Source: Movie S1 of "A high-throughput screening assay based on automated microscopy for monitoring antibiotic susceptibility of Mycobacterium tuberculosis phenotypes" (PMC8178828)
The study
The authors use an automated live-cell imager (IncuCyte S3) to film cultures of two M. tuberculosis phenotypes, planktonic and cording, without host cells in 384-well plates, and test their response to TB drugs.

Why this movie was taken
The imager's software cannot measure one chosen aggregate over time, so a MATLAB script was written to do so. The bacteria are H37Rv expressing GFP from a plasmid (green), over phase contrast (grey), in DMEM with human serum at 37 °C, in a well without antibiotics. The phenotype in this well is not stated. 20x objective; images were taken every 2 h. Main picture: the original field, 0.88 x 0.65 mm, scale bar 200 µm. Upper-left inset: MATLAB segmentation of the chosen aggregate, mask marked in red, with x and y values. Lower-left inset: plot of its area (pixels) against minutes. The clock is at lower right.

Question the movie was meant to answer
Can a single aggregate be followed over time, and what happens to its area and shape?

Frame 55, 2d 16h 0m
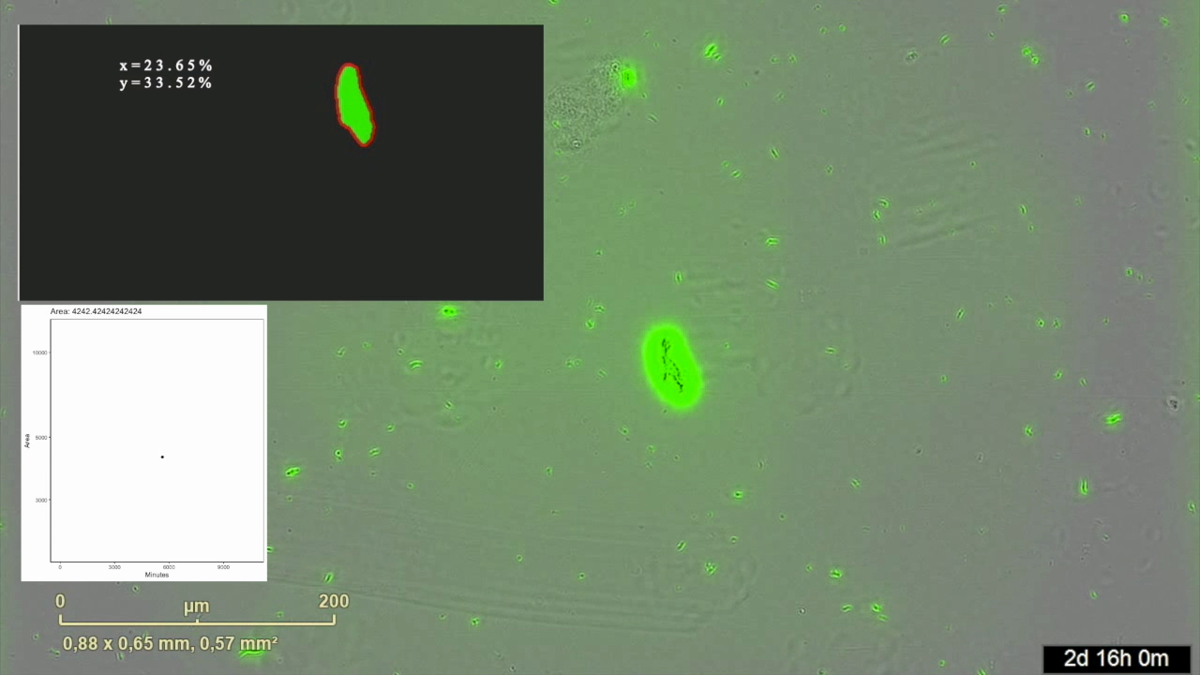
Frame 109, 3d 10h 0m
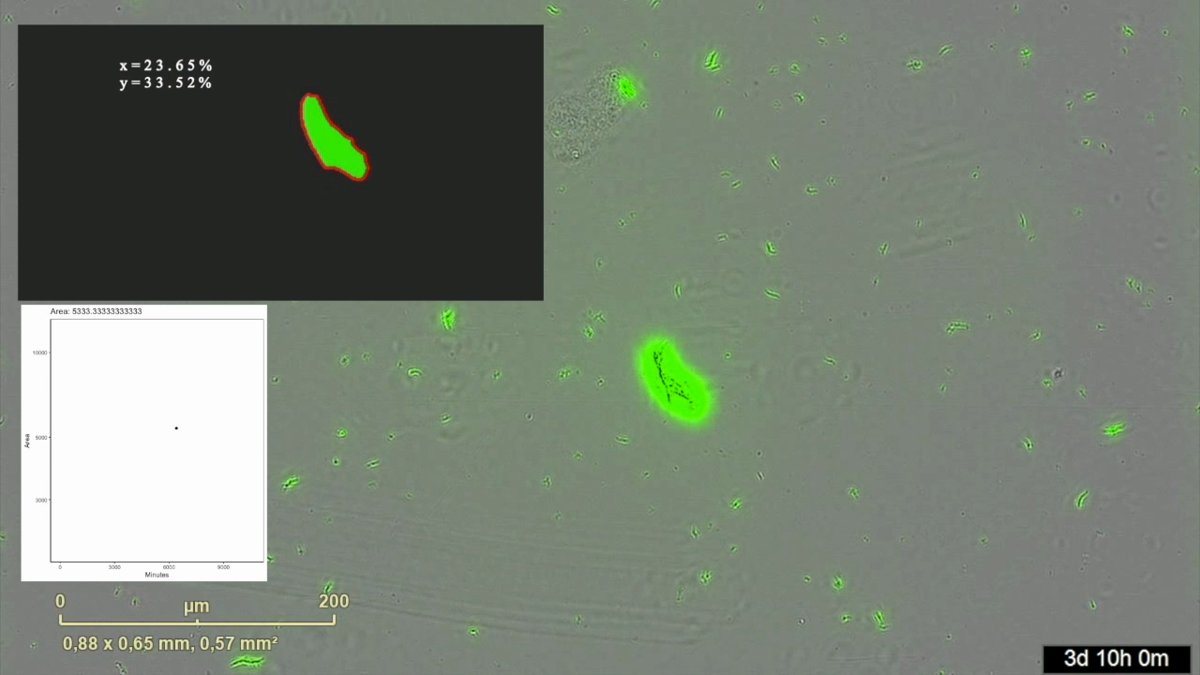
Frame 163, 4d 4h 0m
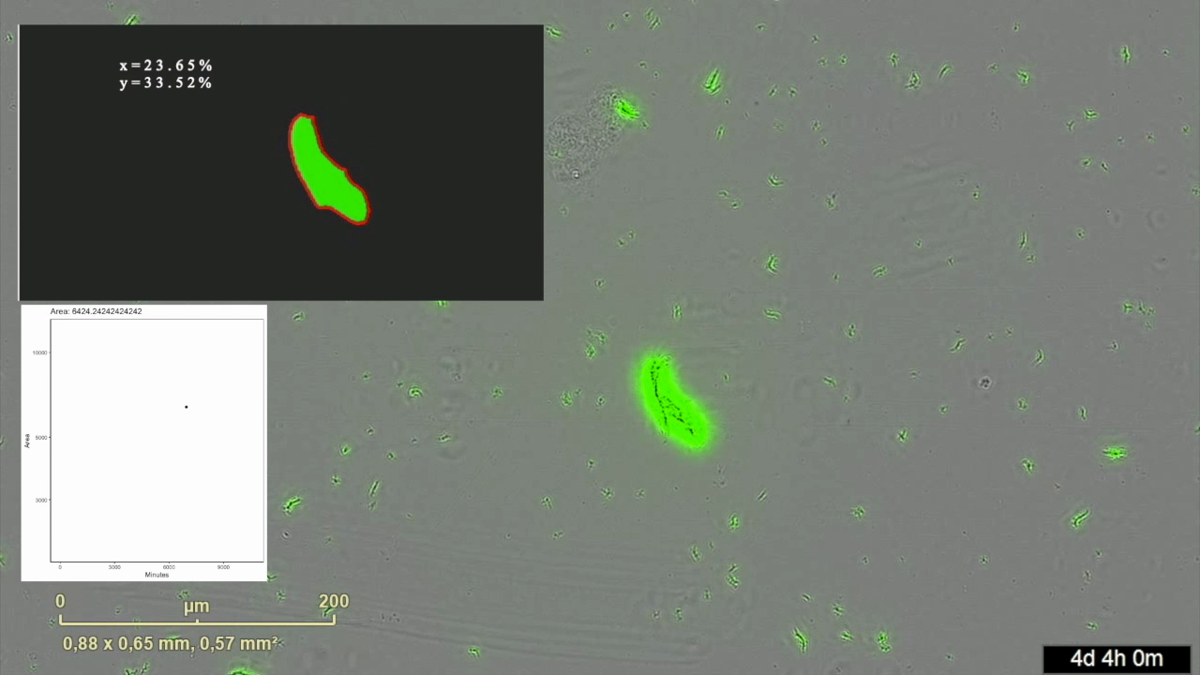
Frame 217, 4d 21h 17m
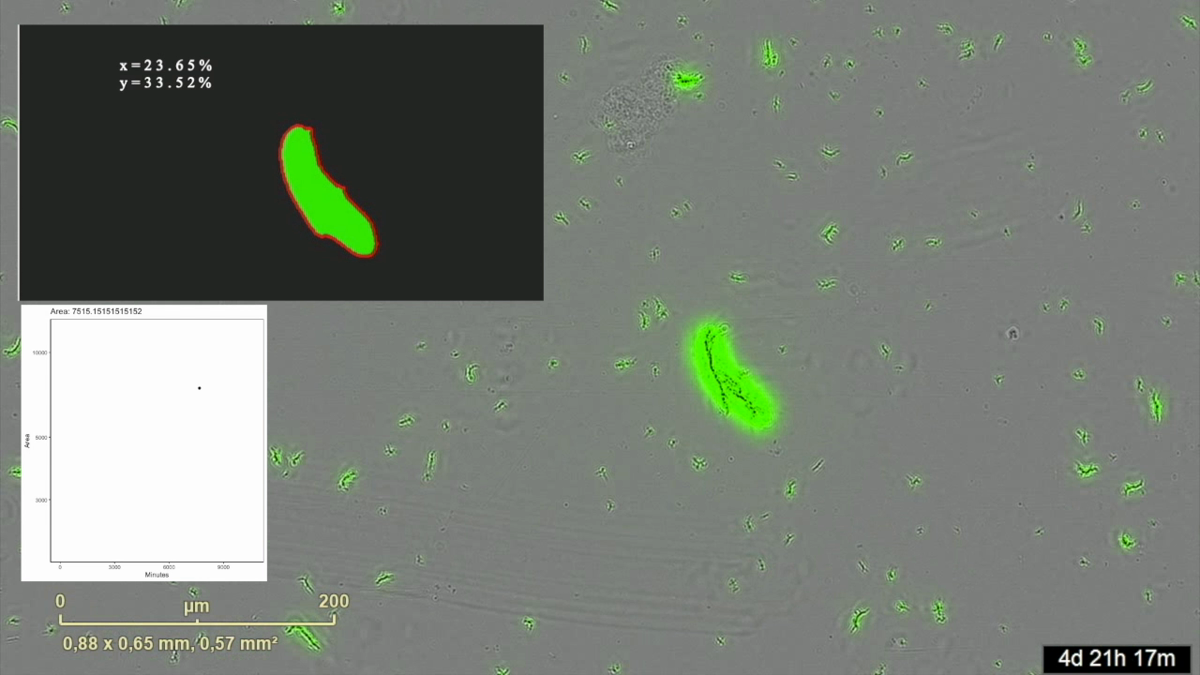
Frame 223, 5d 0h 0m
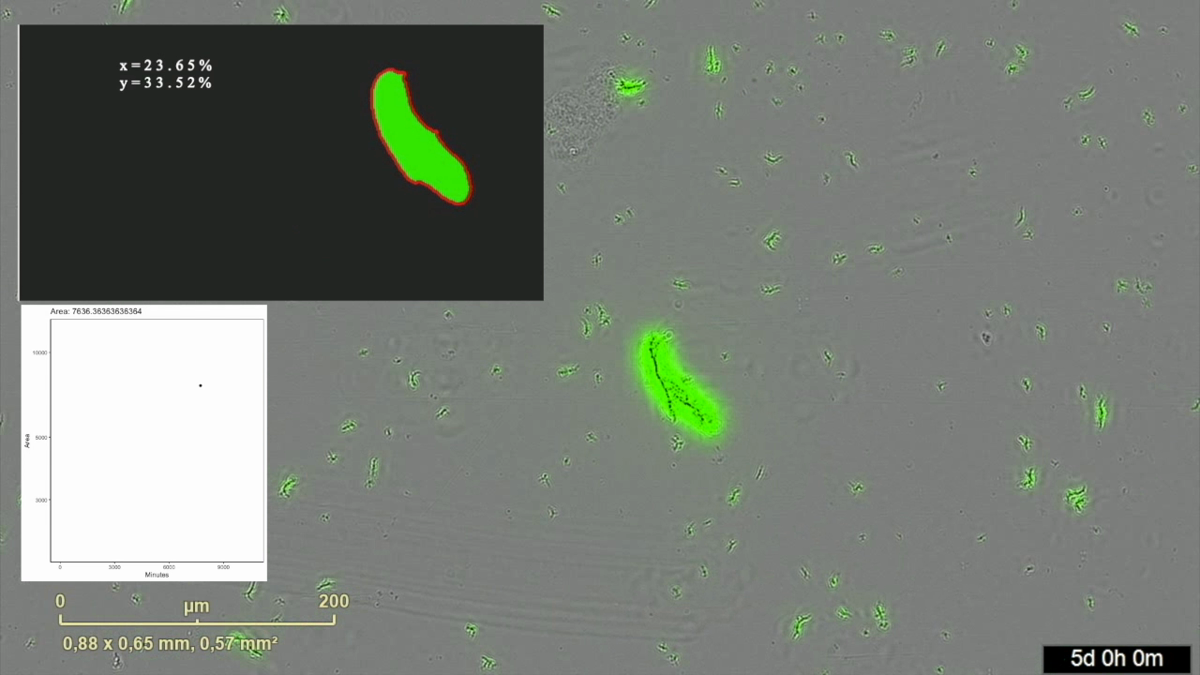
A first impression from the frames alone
The plot's slope falls with size, giving separate support for slowing cord growth. If the dot marks real area and time points on a log axis, its slope is the relative growth rate. By eye, printed area rises 0.55 doublings (3,636 to 5,333) over about the same horizontal distance that later carries only 0.27 doublings (9,333 to 11,273). The slope therefore falls almost twofold, without using the inset mask. With the notes' reading of the minutes axis, this is roughly 40 h per doubling early and 70 h late, close in trend to the mask's 30 to 60 h. The two do not agree in total gain: over what seem to be the same plotted dates the curve rises about threefold and the mask more, perhaps four- to fivefold. Different thresholds or smoothing could explain that gap. Crowding, nutrient limits or growth in depth could explain the slowing itself.

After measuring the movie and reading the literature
Slowing cord growth is the paper's own curve
One clump of tuberculosis bacteria does lengthen and spread more slowly in its last days, but the paper already plots this curve, the plot is almost certainly made from the same mask it was said to check, and the cause of the slowing cannot be told from this movie.

The movie follows one large cord-shaped aggregate of M. tuberculosis for about 5.7 days. The first reader saw the small plot climb less steeply as the aggregate grew and took it as separate support for slowing growth.

What cannot be settled comes first: one cord in one field cannot show why growth slows, and the published movie lacks raw intensities and depth.

The bend itself is there. The vertical axis is logarithmic and the dots give area doubling times near 40 h between 80 and 120 h, 50 h around 130 h and 71 h around 150 h. The reader's estimate was good.

It is not independent evidence. Compared at the same time, mask and dots agree within about 8%, so they are almost certainly one data set. The movie hides this because the plot runs 31 h ahead of the clock at the start and 10 h behind at frame 387, which explains most of the supposed disagreement in total gain. The printed number is not a reading of each frame: in 11 of 11 frames it is a multiple of 12000/99 and it rises linearly with frame number, as an animation sweep would (software inferred).

Is any of it biological? The mask is made with a new contrast stretch and threshold for each image. It begins well inside the glowing cord and ends at the cord's outer edge, so its 6.4-fold gain mixes growth with a moving outline. The dark threads seen in phase contrast give a check without the mask. Their length holds a steady relative rate from 86 to 150 h, then drops about threefold, with separate bootstrap ranges. Late slowing is therefore supported in this cord; the earlier part of the bend is not.

Is it the cord or the culture? Small clusters give a mixed answer. Their summed texture slows through the movie, and 18 of 20 registered regions are slower late than early. Yet only 7 of 20 slow from the middle to the late period, exactly where the cord drops. Rising contrast and imperfect alignment inflate the early values, so neither medium ageing nor a limit special to large cords is shown. I withdraw my earlier preference for a culture-wide cause.

The paper's Figure S2 plots this curve, bend included; the passages read do not comment on it. Gompertz-type slowing of projected area is already used for H37Rv microcolonies (PMC7263823). The finding is right as a reading of the plot, wrong as independent support, and ordinary.

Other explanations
(a) Culture-wide slowing (medium ageing): about 40% as main cause. For: summed texture and 18 of 20 regions slow from early to late; in a first, less well aligned run 21 of 24, 19 of 22 and 11 of 14. Against: only 7 of 20 slow from middle to late in the better aligned run (the first run had 13 of 24, 15 of 22, 9 of 14). Early rates are inflated by rising contrast (22 to 47) and weak image matching (10-image lag correlation 0.07-0.39).
(b) Cord-specific limit (size, crowding, diffusion): about 25%. For: the cord's thread length drops after 150 h while most small regions do not slow further. Against: no second cord, no volume.
(c) Moving threshold: each image is contrast-stretched and thresholded separately. At inset zoom about 1.34 the mask is about 60 x 26 field px at frame 24, inside a saturated core of 75 x 46, but about 173 x 60 at frame 400, at or beyond the fixed-threshold outline of 164 x 53. Mask area grows 6.4-fold while fixed-threshold length grows about 1.6-fold, and fixed-threshold area is nearly flat. This surely distorts the rates and may make the bend before 150 h; about 20% as main cause of the whole bend, since thread length slows late without the mask.
(d) Growth out of the focal plane: about 15%, cannot be tested in 2D.
(e) Axis or sweep artefact: excluded for the dots; true for the printed number.

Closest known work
Nearest is the source itself, PMC8178828 (opened): same aggregate, same curve, bend plotted but not discussed in the passages read.
PMC7263823 (ODELAM, opened): log2 projected area of H37Rv microcolonies on agar over 96 h fitted with a Gompertz curve, i.e. growth that slows; median doubling 22.9 h, exponential phase 52.5 h. Same measure and kind of slowing; differs in solid medium, single bacilli or small clusters at start, many colonies.
PMC2882339 (opened): microcolonies on porous supports, roughly one doubling of size per 24 h before day 7; no slowing test in the passages read.
PMC10642369 (opened): cords in lung-on-chip and axenic culture; no free-cord deceleration in the passages read.
PMC12106844 (abstract only): E. coli colonies, vertical growth slows from nutrient gradients.
Left as new: only that thread length in this one cord holds its rate to about 150 h and then drops, which is a detail, not a new kind of result.

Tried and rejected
Fixed green thresholds on the main picture: halo and saturation dominate, not a fair growth measure. Inset zoom drift as cause of mask growth: rejected, zoom 1.30-1.38 from frame 100 on; before that 1.32 in x and a noisier 1.57 in y. Failed steps: a mask crop that ran past the inset and a script that crashed before its zoom result. Withdrawn: my earlier claim that culture-wide slowing explains the late bend (70%), because the per-region test did not show slowing from the middle to the late period. The first registered run drifted by up to 60 px and is kept only as a weaker repeat.

